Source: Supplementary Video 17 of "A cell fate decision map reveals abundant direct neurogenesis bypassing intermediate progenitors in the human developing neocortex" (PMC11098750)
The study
The authors film basal radial glial (bRG) cells, progenitors with elongated processes, in slices of human fetal cortex and iPS-cell-derived cerebral organoids. They then fix and immunostain the slices and match each filmed cell to its fate markers.

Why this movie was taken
It belongs to the experiments on Notch signalling and basal process inheritance, in week 8-11 organoid slices; no drug treatment is indicated. Cells are infected with a GFP retrovirus; the single greyscale panel is taken to be GFP, which shows cell shape, not fate. After filming, slices were stained for HES1 (Notch target), EOMES (intermediate progenitors) and NEUN (neurons); these stains are not in the movie. Spinning-disk imaging, 20x, maximum projection of an 80-100 µm stack. The printed clock, read as hours:minutes, runs from 00:00 to 45:30; frames are about 15 min apart (inferred). Scale bar 20 µm. Several labelled cells are visible; the first and last frames do not mark the cell of interest.

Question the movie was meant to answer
When a bRG cell divides, what happens to its process, and which daughter, if either, has it afterwards?

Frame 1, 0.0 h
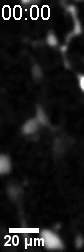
Basal radial glia are neural progenitors that have left the ventricular surface and divide deeper in the developing cortex, many of them keeping a long process toward the pial side. They can self-renew, make intermediate progenitors or make neurons. In other work, the basal process has been linked to contact with surrounding tissue and to Notch signalling, in which ligand on a neighbour triggers cleavage of the receptor and switches on targets such as HES1, holding a cell in the progenitor state. The process can outlast mitosis, so division may leave it with one sister and give the two unequal access to such signals. This movie asks who has it afterwards; HES1, EOMES and NEUN staining later supplies the fates.

At the start, GFP fills a sparse, mixed set of infected cells in the organoid slice. One dim soma carries a thin, straight process toward a much brighter cell body, a radial-glia-like shape, while elsewhere a thick, beaded, branching process winds between cells. Two somata touch near the middle, one tapering; they could be recent sisters, or separate cells overlapping in the projection. I see no clear mitotic figure, and GFP alone cannot tell a progenitor from a young neuron.

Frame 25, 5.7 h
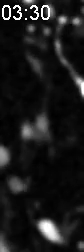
By the printed clock 3.5 h have passed, and no cell has divided; the main activity is remodelling of processes. The brightest lower cell keeps a compact, oval soma while thin side branches appear and vanish within about an hour, on one flank and then the other. This is probably actin-driven protrusion sampling the surroundings, which progenitors and young neurons both do. The thick beaded process higher up straightens from a kinked path into a smooth arc, perhaps under tension or as its cell shifts.

The dim lower soma had its long process until about 01:30, and that process runs past the bright cell rather than ending on it, as my first note implied. Since then the process has faded from view and the soma looks rounder and brighter. It may be retracting or rounding toward mitosis, or a very thin process may have dropped below detection. The central pair stay together, and the upper cell now shows a faint process, so sisterhood remains unproven.

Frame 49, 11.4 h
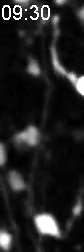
No cell divides in these six hours, but a process proves long-lived while its contents move. The thick process belongs to the bright cell at the field's edge, and it persists as swellings form, change shape and shift along it, the last one sitting beside the soma. These probably reflect cytoplasm or organelles moving, or local membrane folding. At 07:30 the link to the soma dims, then is clear again, so I would not call it severed.

Above the central pair, a faint spindle-shaped cell shortens into a compact soma between 05:30 and 06:30 and stays that way. Three hours without division argue against simple mitotic rounding; it has probably pulled in its ends or moved. One of the pair extends a short process downward, lost by 07:30.

The dim lower soma also stays undivided, weakening my mitosis guess. A long, thin fibre now runs past several somata, and its owner is unclear.

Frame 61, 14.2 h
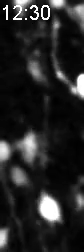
The brightest lower cell now looks like a bRG cell preparing to divide. Until 12:00 its soma barely shifts, changing from angular to spindle-shaped, while a tapered process thickens at its upper end and joins the long fibre. By 12:30 the soma has advanced about half its length in that direction and become a compact oval, while its neighbours barely move. The fibre I called ownerless therefore probably belongs to this cell.

bRG cells are known for mitotic somal translocation, a fast, actomyosin-dependent soma movement along the process shortly before cytokinesis. This jump fits that, but ordinary migration is possible: I see no second cell or cleavage furrow, and GFP does not show chromosomes. The process near the soma has dropped from view while a faint segment persists farther up, so it may have thinned rather than retracted.

Elsewhere, the compact upper cell has lengthened again without dividing, further evidence against mitotic rounding there.

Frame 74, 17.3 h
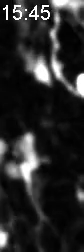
The bright lower cell has divided, and its leading process probably goes to the upper daughter. After 12:30 the soma rounds and shoots about 60 µm up the fibre in half an hour, roughly three and a half soma lengths, about 43 µm of it by 12:45. This fits mitotic somal translocation, which depends on myosin II and ROCK in other work [PMC6710321]. By 13:15 two elongated cells replace the sphere, drawing apart along the axis of travel, joined by a thin strand last clear at 14:00, probably an intercellular bridge.

The parent's ascending fibre dims as the soma rounds. At 13:15 a strand reappears on the same line, now joined to the upper daughter's tip and brighter than before division, then fades but stays detectable. GFP-rich cytoplasm has probably refilled a process that outlasted mitosis.

The lower daughter backs past the central pair, overlapping them in projection, and from 13:30 extends a descending process along the faint trailing fibre; by 14:45 it is long, and later it forks. She may have inherited that trailing end or grown along it. Which end is basal is not shown, but in other work this translocation runs toward the pia and the upper cell usually keeps the basal process [PMC6710321].

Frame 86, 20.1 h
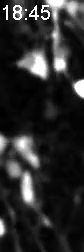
The two daughters diverge in shape: the lower one builds a strong descending process, while the upper keeps only a faint ascending strand. The lower soma slides free of the central pair, becoming a slender spindle by about 17:15, and then creeps on along the descending process. This resembles a soma following its leading process, probably by actomyosin and microtubule forces. The earlier fork gives way to one clear shaft with a swelling, perhaps a growth-cone-like or branching site. That plasticity does not settle whether this process was inherited or newly grown.

The upper daughter stays beside the faint cell, broad and tapered. The thin strand above her, on the line of the parent's fibre, remains detectable until about 17:00; then her broadening soma and the crowded strands around her hide it. Shape does not reveal fate.

One of the central pair extends a process downward, longest around 17:15, then withdraws it.

Separately, the thick process at the field's edge changes abruptly. Between 18:15 and 18:45 its link to the bright soma thins to a faint thread, while GFP concentrates in a compact bulb. Retraction or pinching is possible, but this link dimmed and recovered before.

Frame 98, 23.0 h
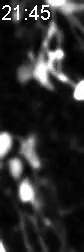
The two daughters are now changing in opposite ways. The lower daughter stops creeping: its leading end stays put while its trailing end draws in, turning the slender spindle into a teardrop by 19:45 and a compact oval by 20:45. Its descending shaft fades near the soma, though the swelling farther along remains faintly visible, so it has probably thinned rather than been lost. A pause between nuclear movements seems likelier than a second mitosis so soon after birth, but GFP cannot exclude either.

The upper daughter sharpens upward after 19:15 and by 21:45 has thin ascending extensions and a short descending one. The descending one looks newly grown. The ascending ones could be new, but a faint strand already rose along this line, so cytoplasm may be refilling the process kept from the parent; overlap with the thick neighbouring process hides the detail.

That neighbour's process did not pinch off: its link to the soma thickens again by 19:45. Its bulb opens into a two-armed loop, perhaps a branch folding back or crossing in projection, and by 21:45 one arm has thinned as GFP gathers in a side knob.

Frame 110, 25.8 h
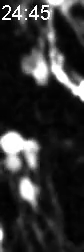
Both daughters keep remodelling, but the upper one still holds a thin ascending process. She separates from the neighbouring thick process by 22:45, and the gap shows that process intact with a second, finer strand rising from her own tip beside it, through 24:45. This strand lies on the line of the parent's fibre, so it is probably the process she kept. Her short descending process withdraws, leaving a compact soma by 24:45.

The lower daughter's soma hardly travels; it puts out short protrusions on its lower flank, which come and go until 23:45, then narrows into a descending taper by 24:15. It is probably re-forming a leading process. Several faint fibres still run below it, but none can be assigned to it with confidence.

The neighbour's loop opens by 22:45: one arm shortens to a stub while the other persists as the ascending shaft, and the stem near its soma thickens. This resembles branch pruning.

Beside the central group, a very bright cell becomes rounder and, at 24:45, abuts the spindle-shaped cell. Mitotic rounding is possible, but no division is visible, and the contact may be overlap in projection.

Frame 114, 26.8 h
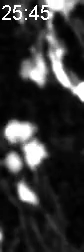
A second progenitor has divided: the very bright central cell, whose rounding I had only called possibly mitotic. By 25:00 its soma has shifted about 11 µm, just over half its width, toward the spindle-shaped body and become a smooth sphere, which it stays until 25:30. By 25:45 two bright cells replace it, arranged obliquely, so cytokinesis was fast. The shift could be a short mitotic somal translocation. The spindle-shaped body vanishes as the sphere forms, so it was probably a bulge of this cell drawn in, though it may lie hidden in the projection; if so, uncovering a hidden cell could mimic part of this division.

A fibre descending below the spindle at 24:45 dims to less than half by 25:15, while the cell is round, and brightens again at 25:45. This is what a thin process outlasting mitosis would do, though other fibres run close by. The new lower daughter tapers toward it and is the likelier inheritor; the upper shows no clear process.

Below them, the earlier lower daughter's taper meets a descending fibre at 25:15, making that fibre probably its leading process.

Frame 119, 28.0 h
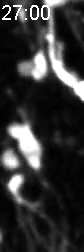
Both cells from the second division now look polarised. By 26:00 they have closed up into one elongated body, probably two sisters flattening against each other as they respread, though the boundary is hard to see and overlap could contribute. The upper end sends a thin strand obliquely upward, visible along much of its length by 26:15 and thicker at its base by 26:45. No strand was detectable on that line between 25:00 and 26:00, so this could be rapid new growth or refilling of a process too fine to see. The lower end keeps a taper above a descending fibre that was already there before mitosis, so the lower sister remains the likelier inheritor.

The first division's lower daughter rounds up between 26:00 and 26:30 without dividing, then shifts slightly upward. By 27:00 its soma is a crescent continuous with a thickened descending process, supporting that fibre as its own. Both curve around a dark round space, probably an unlabelled cell they are bending past. This process is therefore maintained through soma rounding, but its origin, inherited or regrown, remains open.

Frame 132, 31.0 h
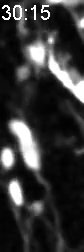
No cell divides; the first division's upper daughter now moves up her line. Between 27:00 and 28:15 her soma advances about 9 µm in the direction of her thin ascending strand, parting from the faint cell beside her, and then stops with only short protrusions showing. A soma following its own process would do this, which supports her hold on it.

In the second pair, the oblique strand from the upper sister fades by 28:00. A different, more upright strand brightens beside it from 27:45, running from her end to the faint cell as that cell separates, and breaks into beads by 29:00. It may belong to either. Meanwhile the lower sister's taper becomes continuous with a long descending fibre that grows clearer, probably as GFP-filled cytoplasm re-expands a process that outlasted mitosis. The two bodies still cannot be separated.

The first division's lower daughter straightens from crescent to rod by 28:00, its process now running directly downward. The curved segment I gave it stays behind as a small body, so it was a withdrawn branch or another cell.

The neighbour's thick ascending process recedes, hooks, then thins to a detached-looking bead, while its side branch fades.

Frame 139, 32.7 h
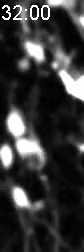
The second pair finally resolves into two cells, supporting the division at 25:45. A notch appears on one flank by 30:30, and by 31:30 the sisters are distinct, touching only at a narrow junction. The upper one compacts into an oval; the lower one shortens and bends, probably as adhesion between them loosens and each cortex contracts separately.

A thin ascending strand meets the upper sister's tip from 30:30 through 32:00, close to where her first strand faded by 28:00, so that process may have thinned below detection and refilled. It passes close to the faint cell higher up, so it could also be a process of that cell. The descending fibre lines up with the lower sister, but its top now ends in a bead beside a dim, rounded region under the bent soma. That region could be a thin part of the sister or another, weakly labelled cell, which would make the fibre's ownership less certain.

The first division's lower daughter extends a short arm to the small body nearby, making a branch likelier, though contact with another cell is possible. The neighbour's thick process shortens further, leaving a bead at its tip.

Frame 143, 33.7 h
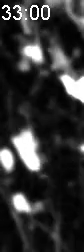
No new division occurs; instead the second pair, resolved only half an hour ago, closes up again. Between 32:00 and 32:30 the lower sister changes from a bent soma into a descending rod, and the dim region beneath it disappears as the rod advances. That region was therefore probably a thin part of this sister into which the soma flowed, though a displaced neighbour is possible. The upper sister slides down against it, so their earlier separation was loosened contact rather than lasting departure.

At 32:45 a second horn rises beside the upper sister, where a dim flap had lain, and by 33:00 the cleft between them is filled. Fast filling of a thin protrusion by GFP-rich cytoplasm probably explains this. A faint ascending strand now meets this shoulder, while the upper sister's earlier strand is barely detectable. Since either sister could own the shoulder, inheritance is less clear again, and the descending fibre still shows a gap below the soma.

The first division's lower daughter keeps its descending processes while shortening slightly.

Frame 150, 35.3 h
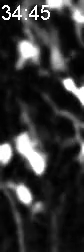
No cell divides, but the first division's lower daughter moves its soma off the line of its descending process. Between 33:15 and 33:30 the soma tips and flattens sideways over the small body, then stands upright by 34:00 with a dark gap between it and the fibre. A thin arm appears from its upper end at 34:30 and by 34:45 arches over to meet the fibre. The soma has probably slid past its attachment point, with the link too thin to see until GFP-rich cytoplasm refilled it; a new protrusion touching another cell's fibre is possible. The small body reappears unchanged, so it may well be separate.

In the second pair, the filled shoulder dims again and a waist marks two lobes by 34:45. The ascending strand, clear from 33:15, now runs alongside the upper sister toward the waist, making the lower sister a plausible owner; overlap leaves inheritance unresolved.

Nearby, a branching process becomes continuous by 34:45, joining a cell at the field's edge, probably through extension or cytoplasmic filling.

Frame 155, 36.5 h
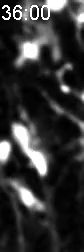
No cell divides, but the neighbour's shortened process regrows. Between 34:45 and 35:15 its link to the soma thins, leaving a GFP-rich bulb; by 35:30 the bulb has split into two beads and a faint tip pushes out. By 36:00 the outer bead has drawn out into a thin hook, while the inner one stays bright. Cytoplasm has probably flowed into a new protrusion, so the earlier shortening was not final loss.

The second pair's waist narrows to a bridge by 35:45 as the upper sister shifts upward, probably loosening adhesion again. The ascending strand still runs beside her toward the waist, keeping the lower sister a plausible owner, and a faint fibre now nearly reaches the lower sister's tip.

The first division's lower daughter keeps its arched link to the descending fibre and becomes a spindle merging with the small body, so my suggestion that this body is separate weakens.

The branching process loses its visible fork and straightens, while its shaft still runs to the field's edge. It has probably withdrawn a side branch, keeping its link toward the cell there.

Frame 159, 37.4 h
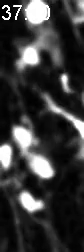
A third progenitor may be preparing to divide. A bright cell at the upper edge hardly moves until 36:30, sends a lobe ahead by 36:45, and by 37:00 has flowed roughly one soma width along it and become a smooth sphere. This fits mitotic somal translocation and rounding, probably actomyosin-driven, but no furrow is visible and ordinary migration remains possible.

The second pair separates further: the lower sister plumps into an oval and moves off, and the bridge dims to a faint link. The ascending strand fades toward the waist, leaving a small loop over the upper sister, so her claim strengthens again.

The first division's lower daughter withdraws its arched link while the small body fills with GFP as a bright foot, probably its own protrusion. The other descending fibre now curves toward this daughter, weakening its assignment to the second pair.

The neighbour's hook collapses into a stub, so its regrowth was brief. The formerly branching process thickens, and a soma enters at the field's edge behind it, probably its own cell body following along the shaft.

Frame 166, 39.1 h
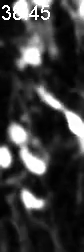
The third progenitor has very probably divided. The smooth sphere persists through 37:30, broadens by 37:45, and at 38:00 is two lobes joined across a shallow waist; the waist deepens until two bright bodies stand apart by 38:45. Progressive narrowing fits cytokinesis better than a second cell drifting into view, although the field's edge cuts both bodies off, and process inheritance cannot be read here.

The formerly branching cell drops its fainter side branch by 38:00, while a GFP-rich swelling forms ahead of its soma. The swelling broadens into the shaft by 38:15, then is set off again by a neck farther forward. Migrating neurons elsewhere show such dilations before the nucleus follows, but a progenitor could also do this.

In the second pair, the lower sister stretches back against the upper one, so their separation was again temporary. At 37:30 the ascending strand curves past the upper sister's flank toward the lower, reviving the lower sister's claim.

The neighbour's stub shrinks and nearly disappears, probably by retraction.

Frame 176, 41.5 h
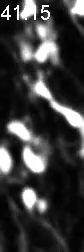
No cell clearly divides; several instead shift their contents between soma and process, showing that a narrow neck need not mean separation. The formerly branching cell sends out a leading tip that forks by 39:15. By 40:00 its shaft thins to a beaded thread, then refills by 40:30 while fine twigs rise from the tip. The soma barely advances, so this is probably growth-cone-like exploration with GFP-rich cytoplasm moving along the shaft; the earlier swelling has not yet led to a soma jump.

In the second pair, the upper sister pulls away by 40:00 and elongates obliquely. A dim patch lies between her near end and the lower sister's flank, but the ascending strand is no longer traceable, so inheritance stays open.

The first division's lower daughter rounds as its foot becomes a small bead, joined by a narrow neck. The unequal sizes argue against cytokinesis, but a separate cell is possible again.

The first division's upper daughter, higher up, draws apart from a dim lobe and leans toward a neighbouring fibre. A bright swelling appears above her by 40:00 and is joined to her by a thin neck by 40:45, perhaps cytoplasm gathering ahead of the soma in her ascending process.

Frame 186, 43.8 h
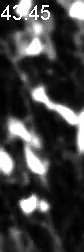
No cell clearly divides; the formerly branching cell stops exploring and pulls back at its front. Its shaft thins to a thread until about 42:30, then refills by 43:15, while the leading tip loses its upward spike and ends blunt, set back slightly by 43:45. GFP-rich cytoplasm is probably shuttling along the shaft again. A beaded strand that I had counted among its twigs now runs past the tip, so it may belong to another cell; faintly, it continues toward the second pair and could be their ascending strand, but no owner can be named.

In the second pair, the dim patch brightens into a tail continuous with the upper sister, and both sisters' ends meet from 43:00. The patch was therefore probably her thin trailing part, refilling as contact returns.

The first division's lower daughter becomes broad and lobed at 43:45, moving back toward the bead after a visible gap, which further weakens the bead as its foot.

The first division's upper daughter withdraws from the neighbouring fibre by 41:45 and, by 43:15, spreads into a triangle whose tip points at the bright swelling above her, keeping that swelling a likely part of her own process.

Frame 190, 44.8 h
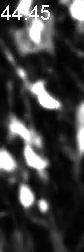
Two somata jump along their processes. The formerly branching cell finally moves its body: its front hardly advances, while its thick rear pulls free of the body at the field's edge by 44:15 and is drawn about 11 µm up the shaft by 44:45. The narrow neck has then filled, and the cell is about three-fifths of its 44:15 length. This resembles nucleokinesis, with the nucleus probably pulled by microtubule motors and pushed by actomyosin at the rear, though GFP does not show the nucleus. The edge body stays behind, so I was probably wrong to call it this cell's root; without rounding, cytokinesis seems unlikely. The beaded strand brightens and meets the tip from 44:00, making it a better candidate for this cell's own leading process, or a fibre it follows.

Higher up, the first division's upper daughter jumps upward by about 13 µm between 44:30 and 44:45, merging with the bright swelling ahead of her. That swelling was therefore probably a dilation of her ascending process, into which the soma flowed.

The second pair stays in contact, its inheritance unresolved. The first division's lower daughter becomes an upright oval, clear of the bead.

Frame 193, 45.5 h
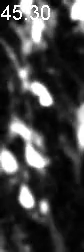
The cell that jumped has stopped advancing and is gathering up its rear: the pointed tail present at 44:45 draws in and is blunt and rounded by 45:15, while the front stays nearly in place. Probably actomyosin contraction at the back is completing the movement. The shaft between soma and bead fills and kinks by 45:15, strengthening the beaded strand as this cell's leading process. A one-sided waist remains at 45:30; a nucleus squeezing forward could produce it, and it is not convincing cytokinesis.

The first division's upper daughter holds her new, higher position. A dim, sheet-like expansion around her narrows into a taper pointing toward that bead, so the bead could also mark contact between two cells.

The second pair stays in contact as the lower sister's short tail fades. The bead below now caps the descending fibre, while the first division's lower daughter has only a faint, curved link to it. The movie ends with the clearest inheritance in the first division, whose parental ascending process most likely stayed with the upper daughter; the second stays unresolved, and shape cannot supply the fates.

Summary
BRG cells divide away from the ventricular surface. In other work, Notch signalling holds cells in the progenitor state, and the basal process may give one sister better access to that signal. In this slice, GFP-labelled cells mostly remodelled, and divisions were brief interruptions. One cell's soma shot about 60 µm up its ascending fibre between 12:30 and 13:00, fitting mitotic somal translocation, and was two cells by 13:15. The parent's fibre dimmed during rounding, then refilled from the upper daughter's tip; the lower daughter built a long descending process along the trailing fibre. A second cell rounded at 25:00 and became two by 25:45; its progeny polarised, separated and touched again until the end. A third rounded at 37:00 and very probably divided by 38:00–38:45, though the field's edge hid its processes. Late on, two somata jumped along their processes without dividing: a formerly branching cell (44:15–44:45) and the first division's upper daughter (44:30–44:45), resembling nucleokinesis.

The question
The first division gives the best answer. The ascending process along which the parent travelled most likely stays with the upper daughter: it dims while the cell is round, brightens at 13:15 on the same line but joined to her, and a thin strand there is seen again beside the neighbour's process at 22:45–24:45. The lower daughter has a descending process from 13:30, inherited from the trailing end or regrown. Which end is basal is not shown, but elsewhere this translocation runs toward the pia and the upper cell usually keeps the basal process [PMC6710321], so the upper daughter is probably the basal-process inheritor. After the second division, a descending fibre dims and returns around mitosis in line with the lower sister, but ascending strands near the pair change and overlap other cells, so ownership is unresolved. The third is uninformative. GFP shape reveals no fates, and a process need not decide them: in mouse apical radial glia, daughters without the basal process were as likely to stay apical radial glia, by regrowing one [PMC6710321].

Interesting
1. Processes fade, bead and refill. Around the first mitosis the leading fibre's signal fell to about half or less, then rose to more than double its earlier level. GFP-rich cytoplasm may leave a persistent thin process for the rounding soma and flow back, so apparent loss need not be retraction. Fairly confident for this fibre and the neighbour's shaft (18:15–19:45), less for the second pair. Test: image membrane-targeted and cytosolic reporters together at higher resolution.

2. The second pair repeatedly separates and re-contacts for about 20 hours. Prolonged contact could let sisters exchange Notch signals directly, alongside any process-based route. The contact is moderately certain given projection overlap; signalling is a guess. Test: mosaic membrane labels, a live HES1 reporter, and Notch-ligand loss in one sister.

3. Pre-division soma shifts differ: about 60 µm in the first cell, about 11 µm in the second. Process attachment or local crowding might set the distance. Low confidence with so few cells. Test: nuclear and membrane reporters across many divisions, with process ablation or acute myosin inhibition.

